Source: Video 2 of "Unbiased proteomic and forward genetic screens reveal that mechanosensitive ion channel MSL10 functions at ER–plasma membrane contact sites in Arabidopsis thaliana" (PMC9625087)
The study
The authors use protein pull-downs, a genetic screen in Arabidopsis thaliana and live imaging to look for proteins that work with MSL10. One protein they examine is synaptotagmin 5 (SYT5), from a family of integral endoplasmic reticulum (ER) proteins.

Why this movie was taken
It is one of four matching movies of normal and point-mutant SYT proteins. This one shows SYT5 S66F, in which serine 66 is replaced by phenylalanine, fused to the red fluorescent protein mRFP (shown in magenta). It was expressed transiently in tobacco leaves and filmed in the epidermis of the lower leaf side, 5 days after infiltration. Magenta shows where the mutant protein is; no other marker is shown. There is a single panel, by confocal microscopy. Images were taken every 3 s for about 2 min; the printed clock reads min:sec. Scale bar 10 µm. The caption does not explain the white arrowhead.

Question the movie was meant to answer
Where is SYT5 S66F-mRFP in the cell, and how does its distribution behave over time, for comparison with normal SYT5?

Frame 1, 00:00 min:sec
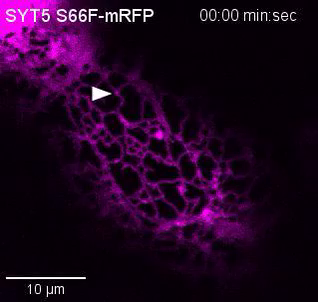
SYT5 S66F-mRFP is marking the cortical endoplasmic reticulum of a tobacco epidermal cell, the membrane network in the thin cytoplasm between plasma membrane and vacuole. The mutant protein outlines fine tubules that meet mostly at three-way junctions and enclose polygons up to a few micrometres across, so S66F has not kept it out of the ER, and the network remains connected in its presence.

In plants generally, actin and myosin extend and slide these tubules, fusion proteins join them, and some sites stay put where the ER is tethered to the plasma membrane. Synaptotagmins are anchored in the ER and can bridge to plasma membrane lipids through C2 domains, so they often concentrate at such contact sites.

Here the signal runs along the tubules but is stronger at several junctions and small patches. These could be contact sites, small sheets or overlapping tubules; without a plasma membrane or contact-site marker, I can't tell. The dense, perforated region at one end of the network is probably thicker cytoplasm or ER sheet, while the fading margins likely curve out of focus. The arrowhead points to a junction beside large polygons. The coming frames test which sites persist while tubules rearrange; comparison with normal SYT5 needs its matching movie.

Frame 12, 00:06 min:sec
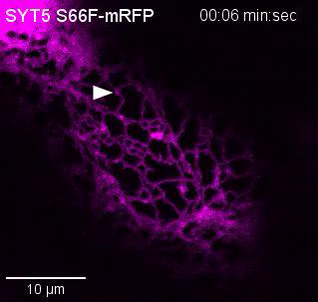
The cortical ER is remodelling within seconds while parts of its framework hold, and SYT5 S66F-mRFP stays on the membrane throughout. The junction at the arrowhead persists and shifts only slightly. The arrowhead shifts with it, so it probably tracks a long-lived node. Several large central polygons also keep their outlines, and the bright patch near the network's middle spreads sideways by 3 s but remains in place.

Elsewhere membrane moves quickly. Toward the far end, rounded polygons become narrower as their tubules slide and reconnect, and the thick strand there, still straight at 3 s, has opened into a looped, perforated patch by 6 s. Membrane also gathers into a denser patch along one flank. Actin-myosin pulling and streaming probably drive this, though slight focal drift could account for some changes at the margins.

This pattern fits a mobile network pinned at some sites. Six seconds is too short to call them plasma membrane contacts, but the mutant protein evidently does not freeze the ER.

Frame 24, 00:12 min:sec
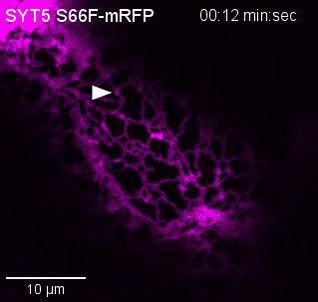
The ER keeps reshaping around a framework that has now held for 12 s. The junction at the arrowhead, the bright central patch and several large polygons persist, strengthening the case for local anchoring, although stable tubule junctions alone could also explain it.

Beside the bright patch, tubules have been drawn into a straight strand that at 9 s runs from the patch almost to the far end; by 12 s it has loosened into roughly parallel tubules. Such a brief straight bundle fits transport along an actin track, though actin is not labelled here. Beside the arrowhead, the polygon is open at 9 s, but by 12 s a thin tubule crosses it. A tubule probably grew or slid across and fused with the opposite side, though one entering from just outside the focal plane would look similar. The looped patch at the far end has already closed into a compact mass by 9 s, and nearby tubules converge on a brighter junction by 12 s.

Along the flank toward the dense region, small loops give way to more elongated strands and a diffuse band of membrane, probably drawn along by streaming cytoplasm. SYT5 S66F-mRFP remains on both moving and persistent ER, so it is not confined to the stable sites.

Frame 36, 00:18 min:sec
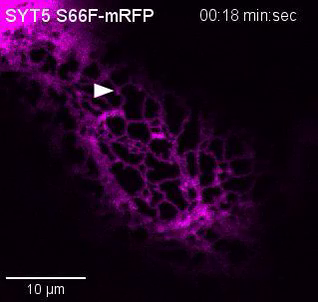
The ER gathers membrane for a moment around one polygon of its stable region while the junctions there hold. Between 15 and 18 s, the thin border of the polygon just below the arrowhead thickens into a bright arc, its signal nearly doubling, and the polygon becomes smaller and rounder. The small loops alongside it first stretch, then merge into a denser band, so membrane could have been drawn in from that flank, but a small sheet sliding across, bundled tubules or ER coming into focus would look the same. With one marker, more membrane cannot be separated from a local concentration of SYT5 S66F-mRFP.

At the far end, the compact mass lengthens by 15 s and extends into a band toward the flank by 18 s, as a ring-shaped polygon beside it narrows. This directional stretching fits actin-myosin-driven flow. The arrowhead junction and bright central patch still persist, so bright sites now include both long-lived spots and structures formed within 3 s: brightness alone does not identify an anchor.

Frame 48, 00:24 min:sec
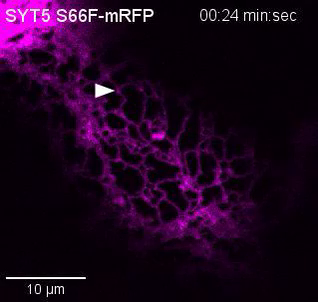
The ER has dispersed the membrane that had just gathered below the arrowhead, so such accumulations last only seconds. By 21 s the bright arc is gone and small polygons ring the site, reaching into the tall polygon beside the arrowhead, as if a sheet or bundle had opened into tubules. By 24 s the tall polygon is open again and its curved border tubule is back, so the local pattern recovers after being disturbed. The band at the far end also breaks up, becoming a diffuse, perforated patch by 24 s.

Remodelling now reaches the central polygons. Between 21 and 24 s a tubule divides the rounded one beside the bright patch, and the polygon below that patch narrows. Along the flank, membrane concentrates in a clump while the band beyond it thins into separate tubules, probably through uneven actin-myosin-driven flow.

The arrowhead junction and bright patch have lasted 24 s although tubules around them rearranged. That favours local anchoring there, perhaps at the plasma membrane, over a generally static network. SYT5 S66F-mRFP still marks both persistent and moving ER.

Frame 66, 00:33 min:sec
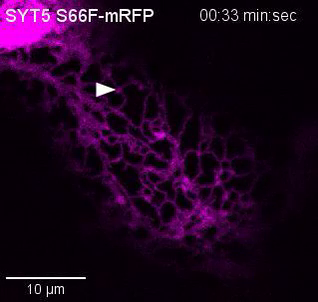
The ER is drawing its flank membrane into a long strand while subdividing the central mesh, and the arrowhead junction still holds at 33 s. The clump that had gathered along the flank spreads out. By 33 s it forms part of a nearly continuous band running back to the dense region, which fills to a bright, seemingly solid mass by 30 s. This alignment suggests pulling or streaming along actin bundles. Thicker cytoplasm moving into focus could also fill the dense region, and its signal reaches the top of the display, so small perforations could be hidden.

At the far end, membrane compacts at 27 s, then opens into loops and small polygons by 33 s, repeating the earlier gather-and-disperse cycle. In the centre, the polygon below the bright patch widens by 30 s, while new tubules divide larger polygons further down by 33 s.

The bright patch remains a short rod, about 1.5 µm long, at the same site, with little change in brightness between 24 and 33 s. It therefore keeps both place and content while the tubules around it are rearranged, as expected of a small, tethered piece of ER, though it could equally be a long-lived small sheet.

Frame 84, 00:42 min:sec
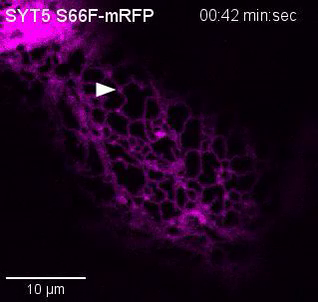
The ER is loosening the long flank band it had just drawn together, while the arrowhead junction holds to 42 s. Perforations open in the band by 36 s, and by 42 s small polygons and separate strands occupy much of its length. Small gaps also show along the edge of the dense region, as expected if sheet-like or crowded ER is converting to tubules, though a shift in focal depth could contribute there.

The far-end membrane gathers by 36 s and aligns into a strand reaching toward the central mesh by 39 s. By 42 s that strand has given way to small polygons and a bright arc, so flow, probably actin-myosin-driven, is again brief and local. Nearer the flank, a long polygon becomes broad and rounded as its bordering tubules shift.

The bright central patch stays at its site but shortens from a rod of about 1.5 µm to a compact oval just over 1 µm long by 39 s, while its brightness changes by no more than about a tenth. Its membrane or SYT5 S66F-mRFP has probably been drawn together rather than lost.

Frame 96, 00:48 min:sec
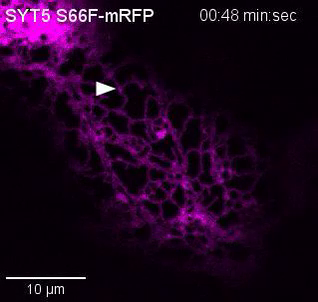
The ER is pulling parts of its mesh taut while membrane along the flank keeps switching between spread and stranded forms. By 45 s the flank near the dense region has broadened into a diffuse, probably sheet-like patch. By 48 s it is narrower and gap-filled, and a bright strand runs from it along the edge of the dense region beneath newly widened polygons. Further along, the thick band thins, and the large rounded polygon beside it becomes angular with straighter sides. Tubules between flank and centre also line up as long strands by 45 s. Straightening fits tubules under tension, probably from actin-myosin pulling against fixed points.

At the far end the bright arc opens into a fine mesh by 45 s, then membrane gathers again by 48 s, another turn of the same cycle.

The arrowhead junction, its curved neighbouring tubule and the bright central patch all persist at 48 s, so SYT5 S66F-mRFP still labels long-lived sites within ER that remodels around them.

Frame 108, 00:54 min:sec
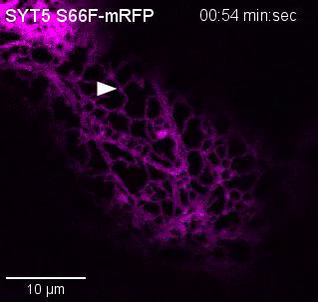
The ER is now bundling membrane into long strands through the middle of its mesh. At 51 s membrane thickens beside the bright central patch. By 54 s it forms a continuous band that comes in from the network's outer margin, passes that patch and meets a second strand from the flank in a V, where thin, nearly parallel tubules and small polygons lay at 48 s. The band lies within about 1-2 µm of the straight strand seen at 9 s, so both may follow one lasting actin track, along which myosin and streaming cytoplasm could gather tubules; actin itself is not shown.

The flank shows the same shift: its diffuse membrane is still patchy at 51 s, then aligns into a straight band by 54 s. Gaps and parallel strands open along the edge of the dense region, although a slight focal change could contribute there.

The bright patch holds its place as the band forms right alongside, but its long axis, level with its earlier orientation until 45 s, is now tilted by some 20-30°. It can evidently pivot without being swept away, which fits a local attachment. The arrowhead junction keeps its curved tubule. SYT5 S66F-mRFP labels both the lasting sites and the new strands.

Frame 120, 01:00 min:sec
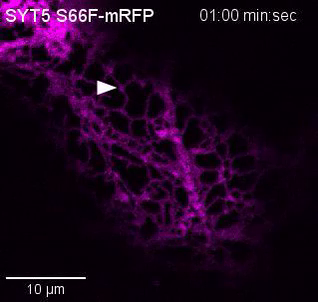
The ER is extending one arm of the V into a trunk-like band while the other arm falls apart. At 57 s the central strand leads to a bright, rounded body lying some 1.5 µm to the side of the old apex; by 60 s it is a thick, continuous band reaching the far-end membrane, with no separate body left. Lengthening by about 5 µm in 6 s is faster than the roughly 0.3 µm/s usual for plant ER remodelling (PMC7094074) and fits rapid myosin-driven streaming along actin. The body may be gathered ER or ER wrapped around a moving organelle, which this marker cannot resolve.

Meanwhile, the flank-facing arm reverts to small polygons and thin tubules, and the flank's straight band spreads into a diffuse patch by 57 s. Beside the trunk, a tall polygon gives way to two broad ones whose tubules run across toward it, probably pulled along as the band moved.

The bright central patch stays put but gains a short, bright bridge to the trunk by 60 s, a possible route for membrane exchange. The arrowhead junction also persists through a full minute. SYT5 S66F-mRFP labels all these forms.

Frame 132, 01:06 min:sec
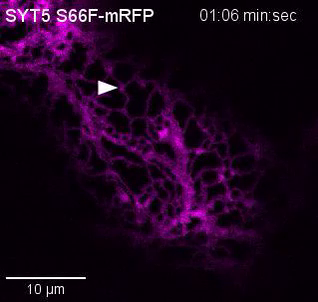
The ER is gathering membrane along the trunk and at its far end. At 1:03 the trunk is broad and smooth, and a bright, perforated mass forms at its tip. By 1:06 a bright bar crosses the far end, where signal has risen by about a quarter since 1:00, while the trunk itself remains thick and bright. Membrane arriving through the trunk would explain this, in the direction the trunk grew, probably by actin-myosin flow, though the frames do not follow individual membrane. Tubules beside the trunk also bend to run along it, as if dragged, so the broad polygon there becomes arched.

The flank-facing arm, which had broken up, briefly brightens into a strand at 1:03, then thins into tubules curving into the trunk. Small polygons replace the larger ones near the trunk's tip, while the flank draws into a narrower band and the dense region opens gaps.

The bright patch becomes compact as its bridge to the trunk becomes less distinct, yet it stays put, as does the arrowhead junction. SYT5 S66F-mRFP thus labels strongly flowing ER right beside a site that resists the flow.

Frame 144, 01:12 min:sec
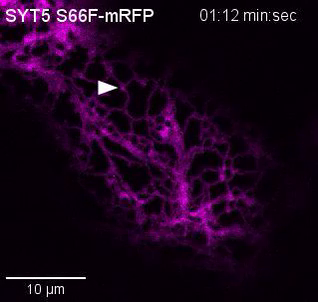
The ER keeps its trunk but redistributes membrane along it, and its connection to the far end keeps changing. At 1:09 the trunk ends in a broad, bright swelling with finer mesh beyond it, while the bar at the far end has become an oblique, straight strand. By 1:12 the bright stretch lies closer to that strand, and a continuous band joins it as the far-end membrane branches. Pulses of actin-myosin transport probably drive this, although 3 s sampling cannot show that the same membrane moved.

The flank-facing arm rebuilds from perforated mesh into a straight, thick segment by 1:12. Beside the trunk, straight oblique tubules appear at 1:09, then give way to a curved border around a broad polygon.

The bright patch again stays put, but its long axis has kept turning while the trunk runs past it and is now about 60° from where it lay during the first 45 s, closer to the trunk's direction. Flow alongside probably turns it without moving it. The arrowhead junction also holds, so SYT5 S66F-mRFP continues to mark both persistent sites and rapidly reorganising ER.

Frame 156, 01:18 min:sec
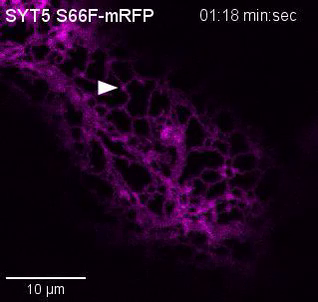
The ER is dismantling the trunk at its far-end half while membrane thickens along the flank. By 1:15 the trunk has narrowed, its brightest stretch sits further back near the flank-facing arm, and the oblique far-end strand has broken up. By 1:18 perforated mesh replaces the trunk's tip. Its extension past the central patch also gives way to polygons, leaving a short, curved band. Loss of actin-myosin pull, or its redirection, could let bundled ER relax back into tubules.

Meanwhile, a continuous band forms from the dense region into the flank by 1:15, then broadens and becomes more diffuse. Along the flank's outer side, a thin, broken strand thickens by 1:18 and reaches the far end; whether membrane from the trunk feeds it cannot be told.

The bright patch stays put as the remaining trunk merges with it into a broader patch, which may be a temporary sheet; SYT5 S66F-mRFP there is not a sharply isolated pool. The arrowhead junction and its curved tubule persist, but a second bright junction on the neighbouring polygon, toward the dense region, which had lasted since the start, dims by about a third at 1:18 and opens into a fork of thin tubules. Even long-lived junctions in this quiet area can therefore come apart.

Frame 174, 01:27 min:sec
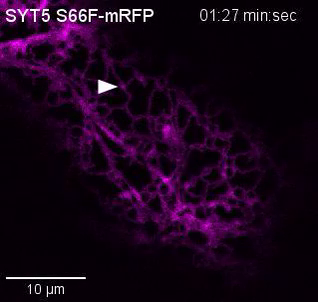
The ER is still unbundling its trunk, and the stable patch outlasts the broad membrane that had merged with it. The trunk fades steadily, becoming more diffuse by 1:21, a narrow band at 1:24, and by 1:27 mostly thin tubules and polygons with a faint band left below the patch. The bright patch is left compact at the same site, so its broadening was temporary and it probably does not depend on the trunk's membrane supply.

The far-end membrane gathers at 1:21, aligns into an oblique band by 1:24, then opens into perforated mesh. The outer flank strand also breaks up. By 1:27 the inner flank instead has two straighter strands diverging toward the far end, and a bright, straight strand appears in the dense region. Actin-myosin pulling has probably shifted again, though focus could affect the dense region.

The arrowhead junction and its curved tubule persist. SYT5 S66F-mRFP thus stays on bundles, mesh and lasting sites as ER converts between forms.

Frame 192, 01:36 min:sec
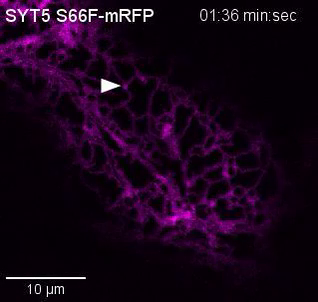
The ER is sending membrane along the flank-facing arm toward the far end, while the remnant of the trunk lingers and then splits. At 1:30 a faint, diffuse band still runs from the bright patch to the far end, though it holds less signal than before. By 1:33 the arm is a continuous strand ending in a compact, bright mass where it meets the trunk. By 1:36 that mass is gone and a bright bar lies about 3 µm further on. If this is the same membrane, it moved at roughly 1 µm/s, plausible for actin-myosin transport, but local gathering and dispersal could look alike.

The trunk then splits as a narrow gap opens along it, leaving a tapering tail on the bright patch. The inner flank's two strands loosen into mesh by 1:30, and the flank near the dense region becomes a broad, diffuse band by 1:36.

The bright patch and arrowhead junction persist, so SYT5 S66F-mRFP still labels lasting sites beside rapidly moving ER.

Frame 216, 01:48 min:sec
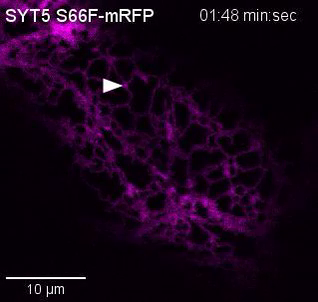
The ER is dispersing the membrane its flank-facing arm had delivered, converting the far-end bar into open mesh. The bar spreads into a diffuse mass by 1:39, develops perforations by 1:42, and becomes small rounded polygons with thick borders by 1:48. The arm frays over the same period, leaving short oblique strands, as expected if actin-myosin pulling weakened or changed direction. The trunk's tail persists to 1:42, then gives way to thin tubules that subdivide the gap beside it.

The bright central patch now changes most: from 1:42 it is a narrow rod lying at about a right angle to its orientation in the first 45 s, and between 1:42 and 1:48 it dims by about a quarter beside nearly parallel tubules. Its position holds, but its orientation, shape and membrane or SYT5 S66F-mRFP content do not, although slight defocus could contribute. The arrowhead junction, its curved tubule and a small ladder of tubules near the outer margin hold better.

The diffuse flank band also opens into polygons. The dense region keeps one bright, compact patch while the ER around it thins into open mesh, without gaining signal overall, so the flank's membrane has not visibly moved there.

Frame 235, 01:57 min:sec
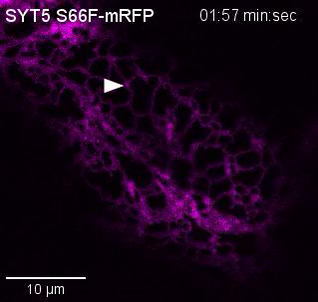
The ER is rebuilding the flank-facing arm and again gathering membrane at the far end, so the dispersal at 1:48 was another passing phase. By 1:51 the far-end mesh has partly filled into a smooth mass and a bright strand ending in a small loop forms along the flank. By 1:54 the arm is continuous, with bright swellings, and by 1:57 it runs into a thick band at the far end. Renewed actin-myosin pulling probably drives this. A straight strand between the far end and the central polygons, clear at 1:51 to 1:54, largely disappears by 1:57, while gaps open in the dense region.

The bright central patch broadens by 1:51, then becomes a compact rod at the same site. It recovers only part of its brightness and stays turned about 90° from where it began, so a lasting site need not keep a fixed shape or load. It, the arrowhead junction and the small ladder near the outer margin persist for nearly two minutes. SYT5 S66F-mRFP therefore marks a mobile ER with long-lived sites; whether these are plasma membrane contacts, or differ from normal SYT5, this movie alone cannot show.

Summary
The cortical ER of this tobacco epidermal cell works as a continuous membrane network whose tubules are moved and rejoined, probably by actin-myosin pulling and streaming, while some sites hold. SYT5 S66F-mRFP marks this network throughout. At 00:00 it outlines tubules and polygons beside a denser, perforated region. A straight strand runs from the central patch toward the far end at 00:09 and soon loosens. By 00:24 membrane has gathered and dispersed along the flank, and tubules have divided polygons in the mesh. Strands form a V through the middle by 00:54, close to the 00:09 route, and one arm lengthens by about 5 µm in 6 s into a trunk reaching the far end by 01:00. Far-end signal rises as the trunk peaks; the trunk then breaks up at its far half by 01:18, fades gradually with a faint band left at 01:30, and has become thin tubules by 01:48. By 01:57 the flank-facing arm is rebuilt and joins a thick far-end band. The arrowhead junction and bright central patch persist throughout. They shift about 1-2 µm in a similar direction, so whole-cell or stage drift probably explains much of their displacement.

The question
The movie answers this partly. Localisation is clear: the network at 00:00 and every later frame has ER form, so SYT5 S66F-mRFP is on cortical ER, in tubules, junctions and denser, possibly sheet-like membrane. Its dynamics are also clear: it redistributes with the ER within seconds (bundles at 00:54, partial breakdown by 01:18, a new far-end band at 01:57), while the arrowhead junction and central patch persist. The mutation therefore does not prevent ER targeting or visibly freeze the network. In the matching movie of normal SYT5, the protein likewise labels tubules, junctions and patches, and several bright sites, including the one its arrowhead follows, last the full 01:57. That cell remodels less overall, at about the pace of the quiet area near the arrowhead here, but it shows no comparable trunk, and one cell of each cannot assign the difference to S66F. Whether the persistent sites are ER-plasma membrane contacts remains open without a second marker. In Arabidopsis, SYT5-GFP shows a beads-and-strings pattern resembling that of the contact-site protein SYT1 (PMC7337092), so such sites are plausible.

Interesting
1. The central patch keeps its place while it turns by about 90°: its long axis is steady until 00:45, tilts as the trunk forms beside it, and is at right angles by 01:42. It also dims more than the network by 01:48 and recovers only partly. A small attached sheet turned by passing flow could do this. Persistence and turning are well supported; loss of membrane or protein only moderately, because focus also matters. Photobleaching the patch and co-imaging plasma membrane, contact-site and actin markers would test this.

2. Remodelling differs locally: polygons near the arrowhead and the outer ladder keep their pattern far better over 24 s than the flank, trunk and far end. Yet a bright junction next to the arrowhead's dissolves at 01:18, so the quiet area is not fixed. Denser tethering or fewer actin tracks could explain the difference. I am fairly confident of it in this cell, not of its cause. Actin co-imaging, myosin inhibition and persistency maps would help.

3. The dense region fills into a seemingly solid mass around 00:30-00:42, opens again after about 00:54, and is more open at 01:57 than at 00:00. ER sheets may have formed and converted to tubules, or cytoplasm may have moved through. Confidence is low because the signal reaches the top of the display when it looks solid, and focus shift or bleaching could contribute to the later thinning. Fast z-stacks with a luminal ER marker could distinguish these.

